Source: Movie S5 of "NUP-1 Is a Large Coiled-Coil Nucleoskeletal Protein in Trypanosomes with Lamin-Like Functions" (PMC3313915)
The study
The authors tag NUP-1, a very large coiled-coil protein that earlier work placed at the edge of the nucleus, image where it sits, and deplete it by RNAi to test what it does in the trypanosome nucleus.

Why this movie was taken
It is a photobleaching (FRAP) experiment on live, untreated, log-phase cells, apparently the procyclic (insect) form, in which NUP-1 is tagged with GFP at its own gene. Cells were held between slide and coverslip at 27°C. White is NUP-1-GFP, the only marker; part of a nucleus is bleached with light. Spinning-disk confocal, 63× objective, 200 ms exposure, 1.98 s between frames; 76 frames would be about 150 s if each is one time point. The caption mentions no separate panels. The scale, the position of the bleached region and the frame at which bleaching happens are not stated.

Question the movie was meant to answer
How does NUP-1-GFP fluorescence in the bleached part of the nucleus, and in the rest of it, behave over time after bleaching?

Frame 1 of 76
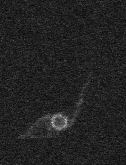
The system is the nucleus of one procyclic *Trypanosoma brucei* cell, whose envelope must hold its shape and organise chromatin in an organism that lacks the lamins animal cells use for this. Before any bleaching, NUP-1-GFP forms a complete, closed ring at the edge of a round nucleus, with a dimmer interior at about half the rim's level. The ring is patchy only at about the 10% level and about as strong on every side, so NUP-1 lines the whole circumference in this optical section. The rest of the cell, a broad body and a long slender end, shows as a faint outline at about a quarter of the rim signal. That is probably mostly cell autofluorescence, since NUP-1 is a nuclear protein. GFP is fused to NUP-1 at its own gene, so the signal should report protein made at roughly its natural level.

Bleaching will destroy the GFP in one part of the nucleus without removing the protein, so any returning fluorescence has to come from unbleached NUP-1 moving in from elsewhere. Freely diffusing molecules would refill the region within seconds while the unbleached part dims; subunits locked into a stable lattice would leave the gap dark. In animal cells only about a fifth of lamin A recovers, with an extrapolated half-time near 140 min, whereas inner nuclear membrane proteins such as emerin recover with half-times of about a minute [PMC539277].

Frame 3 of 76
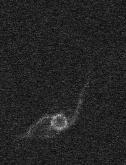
NUP-1-GFP still forms an unbroken ring around the trypanosome nucleus, and the rim holds its level all the way round through this interval, about 4 s if each frame is one time point. No part of the nucleus has been bleached yet, so these exposures serve as the baseline.

The baseline shows that both halves of the rim start out equally rich in NUP-1, so a gap appearing later could not be put down to a naturally NUP-1-poor stretch of the envelope. It also shows that the cell is held nearly still, with nucleus, body outline and slender end keeping their places, so the same piece of rim can be followed from exposure to exposure.

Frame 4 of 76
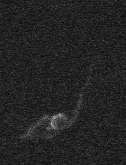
The bleaching light has now destroyed GFP on about half of the nuclear rim. In one step the half facing the cell's slender end falls from the level of its neighbours to about 27% of its starting signal, close to the faint background of the cell body, so nearly all the NUP-1-GFP there is dark. NUP-1 on the opposite half keeps about 93% of its signal, within the noise of a single exposure, and the ring becomes a crescent with distinct ends.

The interior splits in the same way: the side behind the bleached rim drops to cell background, while the side behind the crescent stays at about its earlier level. A pool of NUP-1 mixing freely through the nucleus would have evened out between the two sides, so the interior signal is more likely out-of-focus rim above and below this plane, or bound protein. The faint body outline does not dim on this scale, so the loss is local bleaching and not a change of focus. This frame starts the recovery test.

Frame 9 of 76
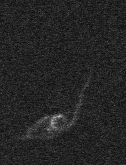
NUP-1 fails to refill the gap over the first 10 s after bleaching. The dark half of the rim averages about 31% of its starting signal in this interval, against 27% just after the bleach, a difference within the scatter of single exposures, and most of what remains there is the cell's own faint background. NUP-1 in the crescent stays at about 98%, so it is not being drained to feed the other side.

Ten seconds is long enough for a freely diffusing nuclear protein to mix across a nucleus only a few micrometres wide. Even a protein as large and elongated as NUP-1, about 400 kDa [PMC11018031], should have begun to spread if it were unattached. The persistent gap therefore argues that most NUP-1 at the rim is bound or assembled, although a small fast fraction of a few percent could be lost in the noise.

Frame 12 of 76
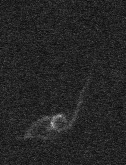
NUP-1 remains confined to the crescent about 16 s after bleaching. The gap averages about 35% of its starting signal and the unbleached half about 98%, so neither recovery nor matching loss stands out from the noise.

The two ends of the crescent are informative. Diffusion of NUP-1 along the envelope would blur them and fill the gap from its borders inward, whereas exchange with a pool inside the nucleus would brighten the whole gap together. The crescent's ends stay where the bleach left them and the middle of the gap stays dark, so neither route is visibly at work.

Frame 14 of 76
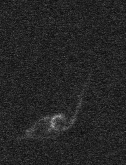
The NUP-1 crescent is unchanged over this short step, about 20 s after bleaching. The bleached half stays near 33% of its starting signal and the unbleached half near 94%, both within the scatter of earlier exposures.

A protein with free access to the gap would be well into recovery by now, so the lack of change continues to favour NUP-1 held in place. It does not yet separate that from slow exchange over minutes, such as inner-membrane proteins of animal cells show.

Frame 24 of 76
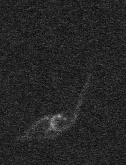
NUP-1 holds the bleach pattern through this longer interval, to about 40 s after bleaching. The dark half still averages about 32% of its starting signal, the bright half about 96%, and the gap still spans about half the circumference with its borders in the same places.

The fixed borders also test whether the nucleus is turning. Rotation in the plane of view would carry the crescent round, and the crescent keeps its orientation relative to the cell's broad and slender ends to within a few degrees. The lack of recovery is therefore not being hidden or mimicked by a turning nucleus.

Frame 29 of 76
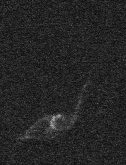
NUP-1 is still absent as a fluorescent protein from the bleached half about 50 s after bleaching. That half averages about 34% of its starting signal, much of it the cell's background, while the crescent keeps about 96%.

Fifty seconds approaches the roughly one-minute recovery half-time of membrane proteins such as emerin in the animal nuclear envelope [PMC539277]. If NUP-1 drifted along the membrane in that way, the gap should by now be well on the way to half-filled. The rim behaves more like an assembled layer than like a set of separately diffusing proteins.

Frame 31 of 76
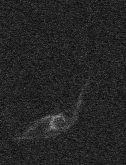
The unbleached NUP-1 crescent now looks slightly dimmer, averaging about 88% of its starting signal over this step, while the gap stays at about 32%. The crescent's loss is therefore not matched by any gain on the bleached side, where NUP-1 leaving the crescent for the rest of the rim would have to appear.

Repeated imaging fades GFP wherever it sits, and that is the likelier cause. Only two exposures lie in this step, so the size of the drop is uncertain, and a slight change of focus could add to it.

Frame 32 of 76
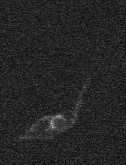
The nucleus shows no change beyond noise over this single step, about 55 s after bleaching: the bleached half is near 36% of its starting signal and the NUP-1 crescent near 91%.

Such a short step could reveal only fast exchange. Its value is that the half-dark, half-bright rim is still recognisable in a single exposure, so the contrast between bleached and unbleached NUP-1 does not depend on averaging.

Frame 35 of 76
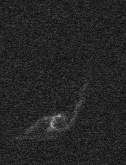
NUP-1 stays divided between a dark and a bright half about a minute after bleaching. The gap averages about 32% of its starting signal and the crescent about 93%.

Newly made NUP-1-GFP is unlikely to contribute on this timescale, because synthesis of so large a protein, GFP maturation and import into the nucleus together probably take many minutes. The only realistic source for recovery is NUP-1 already in this nucleus, and the crescent holds plenty of it. The gap is dark because that protein is not moving in, not because none is available.

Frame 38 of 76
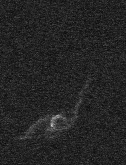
The bleached half of the rim keeps its low level, about 31% of the starting signal, about 67 s after bleaching, while the NUP-1 crescent averages about 86%. The crescent is drifting down slowly without any return in the gap.

The interior remains split too, dimmer behind the bleached half than behind the crescent. Free NUP-1 in the nucleoplasm would erase that difference within seconds, so this nucleus shows no sign of a large soluble reserve that could resupply the rim.

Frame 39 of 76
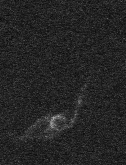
NUP-1 shows no redistribution over this single step, about 69 s after bleaching; the gap and crescent are within noise of their recent levels.

The nucleus also keeps its size and round outline, and a single ring with no elongation is what an interphase nucleus would show. *T. brucei* divides its nucleus without opening the envelope [PMC8255026], so slow remodelling of the NUP-1 layer during growth or division would fall outside a recording of a few minutes. The stability seen here applies to one moment in one cell's cycle.

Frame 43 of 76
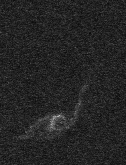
NUP-1 continues to hold the bleach pattern about 77 s after bleaching: the gap averages about 32% of its starting signal and the crescent about 88%.

The nucleus as a whole is losing fluorescence rather than sharing it out. If NUP-1 were moving from the crescent into the gap, total nuclear signal would stay level while the two halves converged. Here the bright half declines, the dark half stays flat and the total falls, which fits imaging fade of a NUP-1 layer whose parts stay put.

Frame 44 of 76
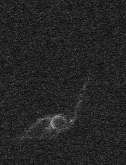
The nucleus shows no change beyond noise over this single step, about 79 s after bleaching, with the gap near 35% of its starting signal and the NUP-1 crescent near 89%.

The faint cell body offers a partial check on fading, and it has dimmed less than the crescent has. It is not an ideal control, because its signal is probably not GFP and may fade at its own rate. An unbleached neighbouring nucleus would settle the point, but only one cell is in view.

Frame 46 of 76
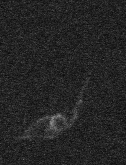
The NUP-1 layer keeps a stable boundary between its bleached and unbleached parts about 83 s after bleaching. The crescent averages about 84% of its starting signal and the gap about 34%, and the ends of the crescent have neither crept into the gap nor blurred in any way that can be measured.

Lateral diffusion in the envelope would move those ends first, before the middle of the gap changed. Their stability argues against NUP-1 sliding along the membrane as separate molecules, and fits molecules connected to one another or to fixed structures at the nuclear edge.

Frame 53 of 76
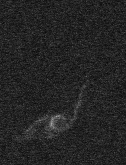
NUP-1 on the bleached half has still not recovered about 97 s after bleaching, averaging about 32% of its starting signal through this interval, while the crescent averages about 86%.

The recording has now outlasted one recovery half-time for emerin-like membrane proteins of animal cells by a good margin. If even a fifth of NUP-1 exchanged that quickly, the gap would have risen by roughly a tenth of its starting signal, and no such rise is seen. Rapid exchange of a large fraction can therefore be excluded in this cell, though a small mobile fraction cannot.

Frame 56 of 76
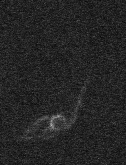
The half-dark NUP-1 ring persists about 103 s after bleaching, with the gap near 32% of its starting signal and the crescent near 84%.

The lasting gap shows that NUP-1 is held in place, not what holds it. Its ends can both self-associate, and later work proposes a network in which those ends form hubs joined by the long coiled-coil repeats [PMC8255026]. NUP-1 and a second lamina protein, NUP-2, also depend on each other for correct placement [PMC5159534]. Links to pore complexes or chromatin could slow exchange as well, and this movie cannot separate these.

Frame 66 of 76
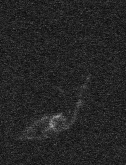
NUP-1 has still not moved into the bleached half about 123 s after bleaching. The gap averages about 34% of its starting signal over this 20 s interval and the crescent about 86%, with the gap covering the same half of the rim.

The cell and nucleus have drifted only slightly, by about a tenth of the nuclear diameter since the start and largely together, and the crescent has kept its orientation. The nucleus therefore appears held in a fixed attitude within the body. This cell is pressed under a coverslip and barely moves, so that may say more about the mounting than about any tether between the nucleus and the cell's cytoskeleton.

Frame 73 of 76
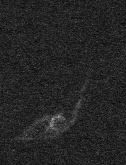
The NUP-1 layer is still half dark about 137 s after bleaching. The gap averages about 34% of its starting signal, against about 31% in the first seconds after the bleach, while the crescent has slipped to about 81% through gradual fading.

Allowing for the cell's background and for fading, NUP-1 has refilled at most about 6% of the gap, and imperfect background correction could account for that. This is compatible with lamin-like behaviour: animal lamin A exchanges so slowly that only about a fifth returns, over hours [PMC539277]. A process that slow would be invisible in a recording of this length, so the movie cannot tell a very slowly exchanging layer from a permanent one.

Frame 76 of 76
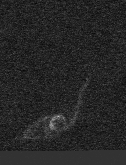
The movie ends about 143 s after bleaching with NUP-1 still divided between the same dark and bright halves of the nucleus. The gap averages about 32% of its starting signal in these last frames, essentially its level just after the bleach, and the crescent about 86%. Its borders have moved by no more than a few degrees since the bleach.

The bleached half therefore does not measurably recover, and the unbleached half loses only a little, without any matching gain next to it. NUP-1 in this live interphase-like nucleus behaves as an assembled layer with little or no exchange over about two and a half minutes. Turnover over many minutes, or during nuclear growth and division, remains untested.

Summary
The system is the nucleus of one procyclic *Trypanosoma brucei* cell, an organism without the lamins that support the nucleus in animals. NUP-1, a coiled-coil protein of about 400 kDa [PMC11018031], first forms a complete, nearly even ring at the nuclear edge (frames 1 to 3). At frame 4 (about 6 s, if each frame is one time point) bleaching light abruptly darkens about half of the rim, the half facing the cell's slender end, to 27% of its starting signal, close to the faint background of the cell body. The opposite half stays bright as a crescent. From then to frame 76, about 143 s later, the crescent keeps its place, its ends do not measurably spread, and the dark half stays dark. The crescent itself fades slowly. NUP-1 thus behaves as an assembled layer whose subunits scarcely exchange on this timescale, which is compatible with a lamin-like role.

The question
The bleached part does not measurably recover. It averages about 31% of its starting signal in frames 5 to 9 and about 34% in frames 67 to 73 (about 137 s after bleaching), with no trend distinguishable from noise. Allowing for cell background and fading, at most about 6% of the gap refilled. The unbleached part keeps about 98% of its signal in frames 5 to 9 and declines to about 80 to 85% by the end. Total nuclear signal falls over the same time, so the loss is better explained by imaging fade, perhaps with slight defocus, than by NUP-1 moving across. The borders of the gap stay within a few degrees of where the bleach left them, which rules out both visible lateral spreading and rotation in the plane of view. Free diffusion is excluded, and so is exchange of a fifth or more of NUP-1 with a half-time near one minute, as emerin shows in animal nuclei. Exchange as slow as that of animal lamin A, half-time about 140 min [PMC539277], would not have been detected. This is one cell, without an unbleached neighbouring nucleus as a fading control.

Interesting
First, the nuclear interior divides along with the rim. At frame 4 the interior behind the bleached half drops to cell background, while the side behind the crescent stays nearly as bright as before, and the difference lasts to the end. I am fairly confident of the split. It suggests that the interior signal is mostly out-of-focus rim or bound NUP-1, not a soluble reserve. Later work has left open whether a nucleoplasmic fraction of NUP-1 exists [PMC8255026]. Bleaching only the nuclear centre and imaging in three dimensions would test it.

Second, the bleach mark shows that the nucleus does not turn relative to the cell by more than about 3 degrees in the plane of view over about 143 s. The measurement is solid, but its meaning is a guess. No clear counterparts of the LINC complex, which ties the animal nucleus to the cytoskeleton, have been recognised in trypanosomes [PMC11018031], so another tether may exist; equally, the coverslip may simply have stilled the cell. Following bleach marks in freely swimming or gently confined cells, with and without disrupted microtubules, would separate the two.

Third, NUP-1 might be fixed over minutes yet remodelled as the nucleus grows and divides inside its closed envelope. Photoconvertible NUP-1 followed through a whole cell cycle would test that.

